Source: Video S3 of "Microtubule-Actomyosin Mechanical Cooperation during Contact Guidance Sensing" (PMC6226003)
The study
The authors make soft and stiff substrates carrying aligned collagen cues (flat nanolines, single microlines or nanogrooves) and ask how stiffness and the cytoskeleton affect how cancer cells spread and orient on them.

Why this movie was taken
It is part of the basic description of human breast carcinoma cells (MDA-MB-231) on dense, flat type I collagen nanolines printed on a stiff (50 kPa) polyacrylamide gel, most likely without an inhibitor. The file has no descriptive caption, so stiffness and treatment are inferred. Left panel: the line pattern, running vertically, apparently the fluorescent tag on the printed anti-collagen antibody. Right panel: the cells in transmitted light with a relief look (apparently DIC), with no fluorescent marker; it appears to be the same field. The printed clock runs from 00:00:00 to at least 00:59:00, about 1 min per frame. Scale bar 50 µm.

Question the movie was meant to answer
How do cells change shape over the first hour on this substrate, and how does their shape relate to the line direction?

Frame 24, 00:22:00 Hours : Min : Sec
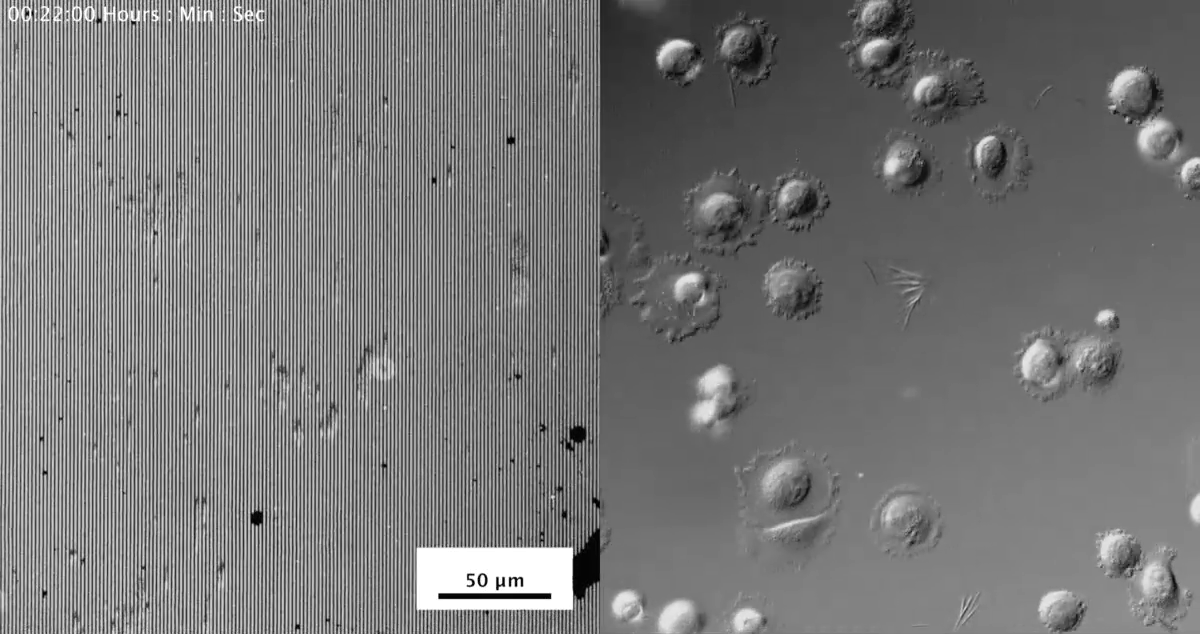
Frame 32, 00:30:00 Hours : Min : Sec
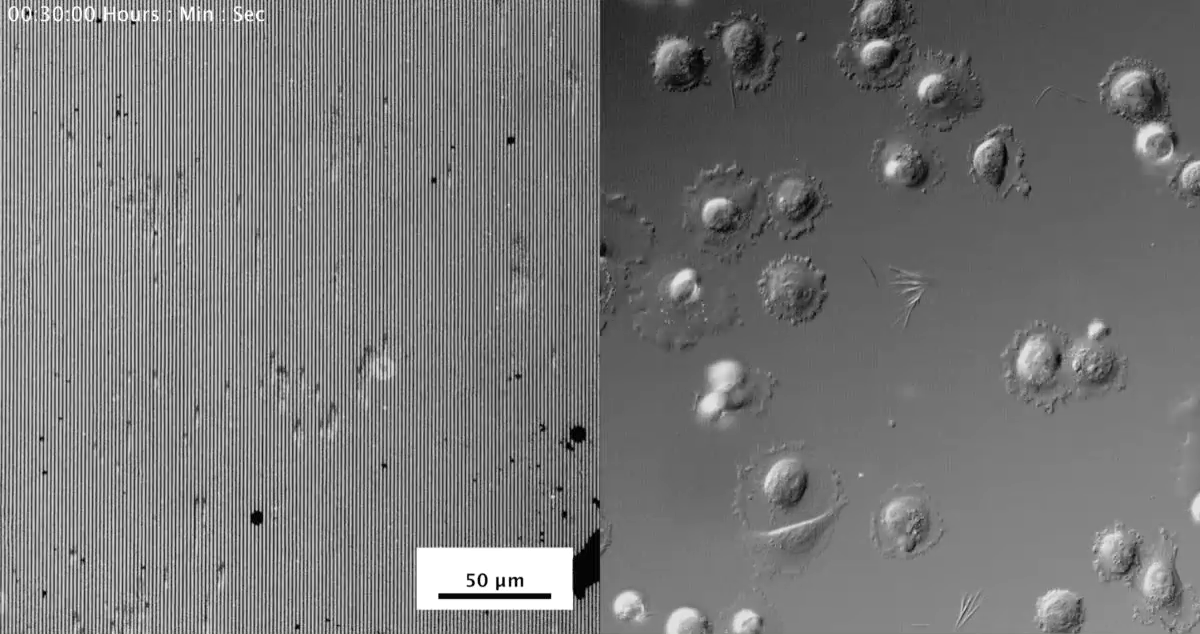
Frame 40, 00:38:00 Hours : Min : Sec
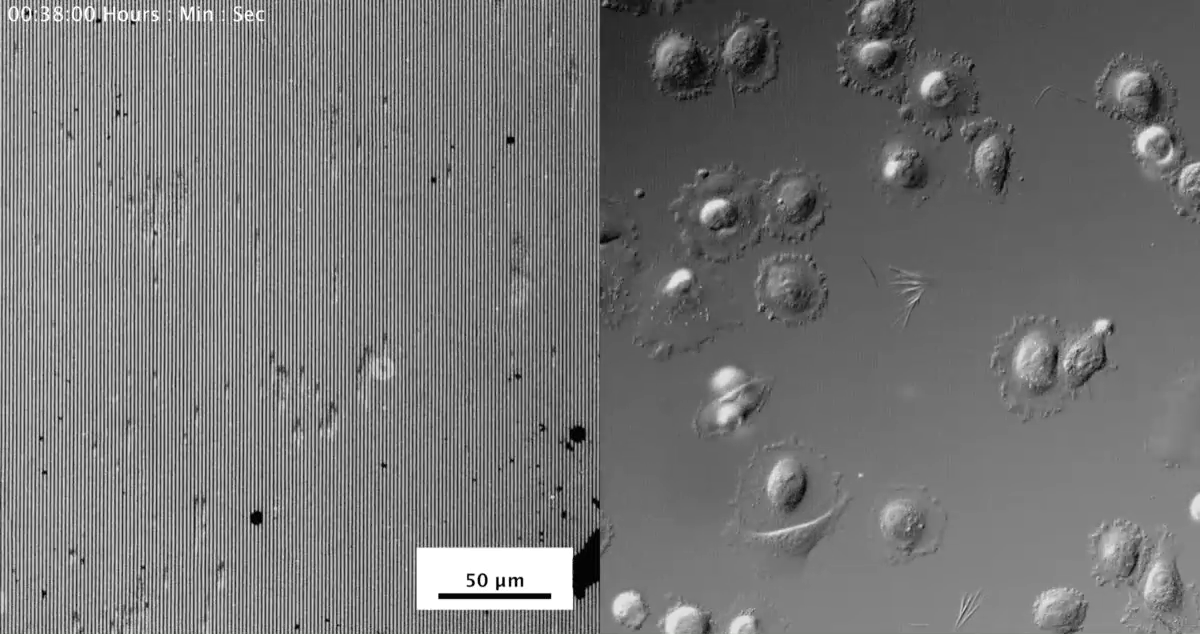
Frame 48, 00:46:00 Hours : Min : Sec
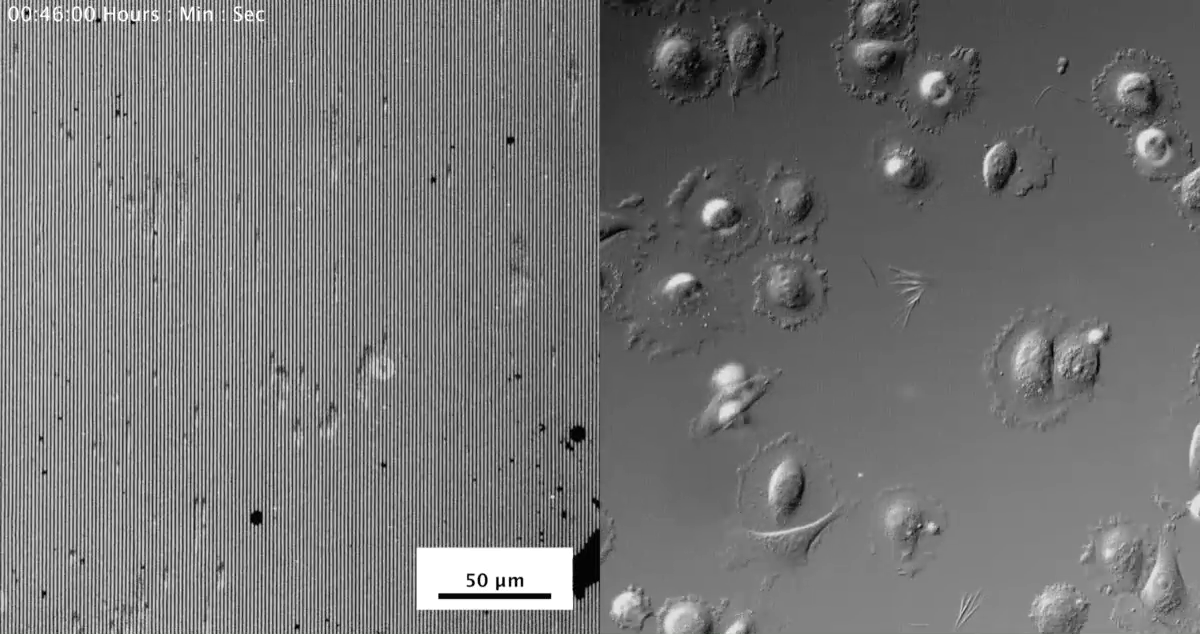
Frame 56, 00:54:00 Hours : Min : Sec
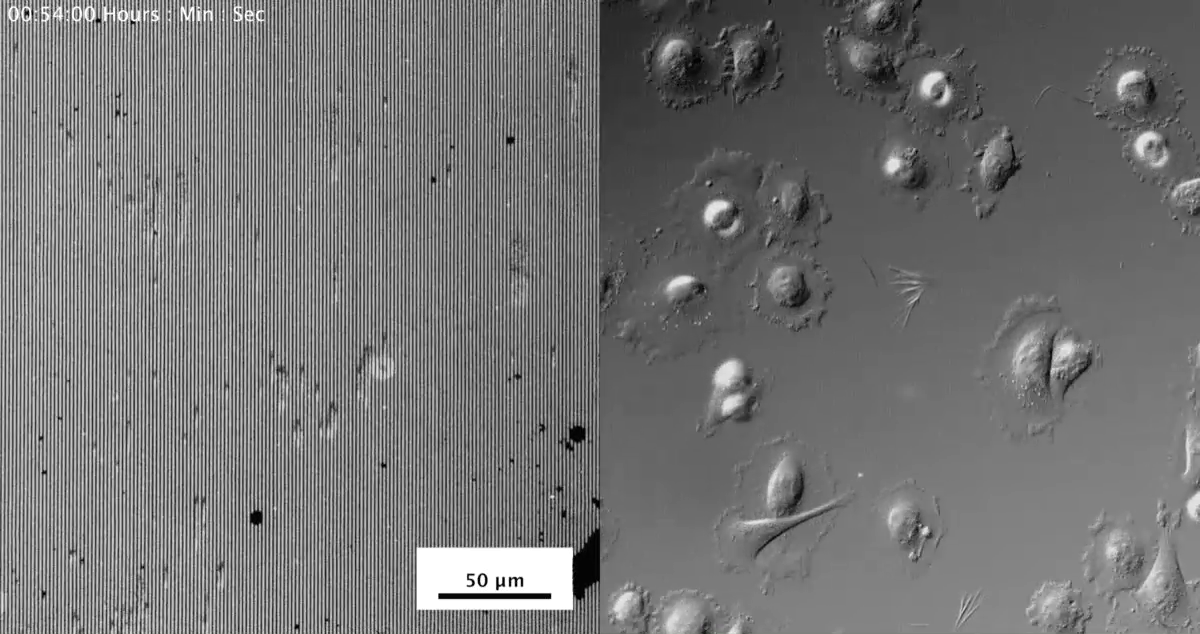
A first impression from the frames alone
The most persistent guided cell appears to lie beside the most damaged part of the pattern. Seen: the lower-right corner of the pattern panel has a dense group of dark spots and a large dark wedge, and the scale-bar box hides part of the pattern there. If the panels show the same field, the tapered cell lies in or next to this region, with its tip toward the spots. The notes count this cell as the longest-lasting case of alignment. Inference: missing collagen or a local gel defect could confine the adhesions and shape the cone, so it may not report guidance by intact lines.

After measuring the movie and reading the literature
Tapered cell spans a hole in the pattern
One cone-shaped cell at the lower right settled on the rim of the largest hole in the printed collagen pattern and has one straight side stretched over it, so its shape is not clean evidence of guidance by the lines, though what the hole contributed is untested.

This report concerns one cell at one hole. No other movie has a comparable hole, the lines under the scale bar are hidden, and neither collagen nor adhesions were imaged, so cause is untested.

The first reader saw the cone-shaped cell next to the worst damage in the print. That is right, and the contact is closer than described. The panels share the same drift, but fine registration is poor, so positions are good to several pixels, a few micrometres.

The wedge is the largest hole, about 250 um2 visible. The cell landed on its rim and later covers part of it. Its right side is a straight edge over the hole, 16-17 degrees off the lines. By the same edge rule none of 10 other cells had so straight a side, although their windows were hand-placed and an earlier version of the test gave no answer. The cell also reached less far toward the hole than elsewhere; none of 10 others had so short a side in both frames examined, though 3 did in one.

Some results speak against a sharp barrier. The lower lamellipodium crept up to 4.5 um past the rim. Texture filled 22-66% of the wedge core, and the zone beyond the flank rose from 0 to 16%. Part of this may be cell overhang and shading, which DIC cannot separate from attachment.

Lines still matter. In frames 57-61 the tip's texture runs within 8 degrees of the lines, and other cells' margins seldom do (2 of 36 readings). Earlier, in frames 43-56, it was 7-26 degrees off, so line-following is clear only late, as the tip thins.

The best reading is mixed: right flank probably set by the hole (about 70%), late tip by the lines, left side perhaps by a neighbour. Whether the hole was needed for the taper is open. The first reader's caution is partly supported; the stronger claim, that the cell reports no guidance, is not.

Bridging of non-adhesive gaps and gap-driven alignment are known on designed patterns. The paper's text, Figures 1-3 and S2-S5 show no such case, and its conclusions use many fixed cells. The lesson is small: do not count this cell as clean guidance. Raw pattern frames without the bar, paxillin staining, and holes printed at several orientations would decide.

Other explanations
1. Line guidance alone, hole incidental (about 20%). For: tip texture is line-parallel in the last 5 frames over visible lines. Against: 7-26 deg off in frames 43-56; flank 16-17 deg off the lines.
2. Crowding by the left neighbour (contributor, about 50%). For: the left flank faces it throughout. Against: does not explain the right flank. Untested.
3. Ordinary polarisation and tail retraction (contributor, about 25%). For: tip shortens in frames 58-61; one-sided short reach occurred in 3 of 10 other cells in one frame. Against: not sustained in those cells.
4. Hole lacks fluorescence but not collagen (about 15%). For: the cell covers part of it and creeps in. Against: straight edge and low texture beyond it.
5. Panels not the same field (below 3%). Against: shared drift.

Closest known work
Nearest: PMC7357833 (passages read). Same: non-adhesive gaps in printed protein are avoided or bridged and decide cell alignment. Differs: designed periodic gaps, fibronectin, myofibroblasts.
PMC8391736 (passages read). Same: cell edges span non-adhesive areas between attachments as contractile inward arcs. Differs: designed crosses, U2OS cells, actin imaged; here the edge is straight and actin unseen.
PMC6244288 (seen in search only, a check, not opened): related contact guidance work.
Left as new: only an accidental hole in a nanoline print, with one carcinoma cell.

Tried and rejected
Registration by mean brightness: no peak at zero offset. Registration by quadrant: scattered. Automatic orientation against distance from holes: cells merged, DIC shading biases angles. First edge-straightness test: window included neighbours and gave no answer; repeated with the a check edge rule. Small holes as barriers: lamellipodia or cells pass over them. Frames 5 and 6 are near duplicates, outside the window.

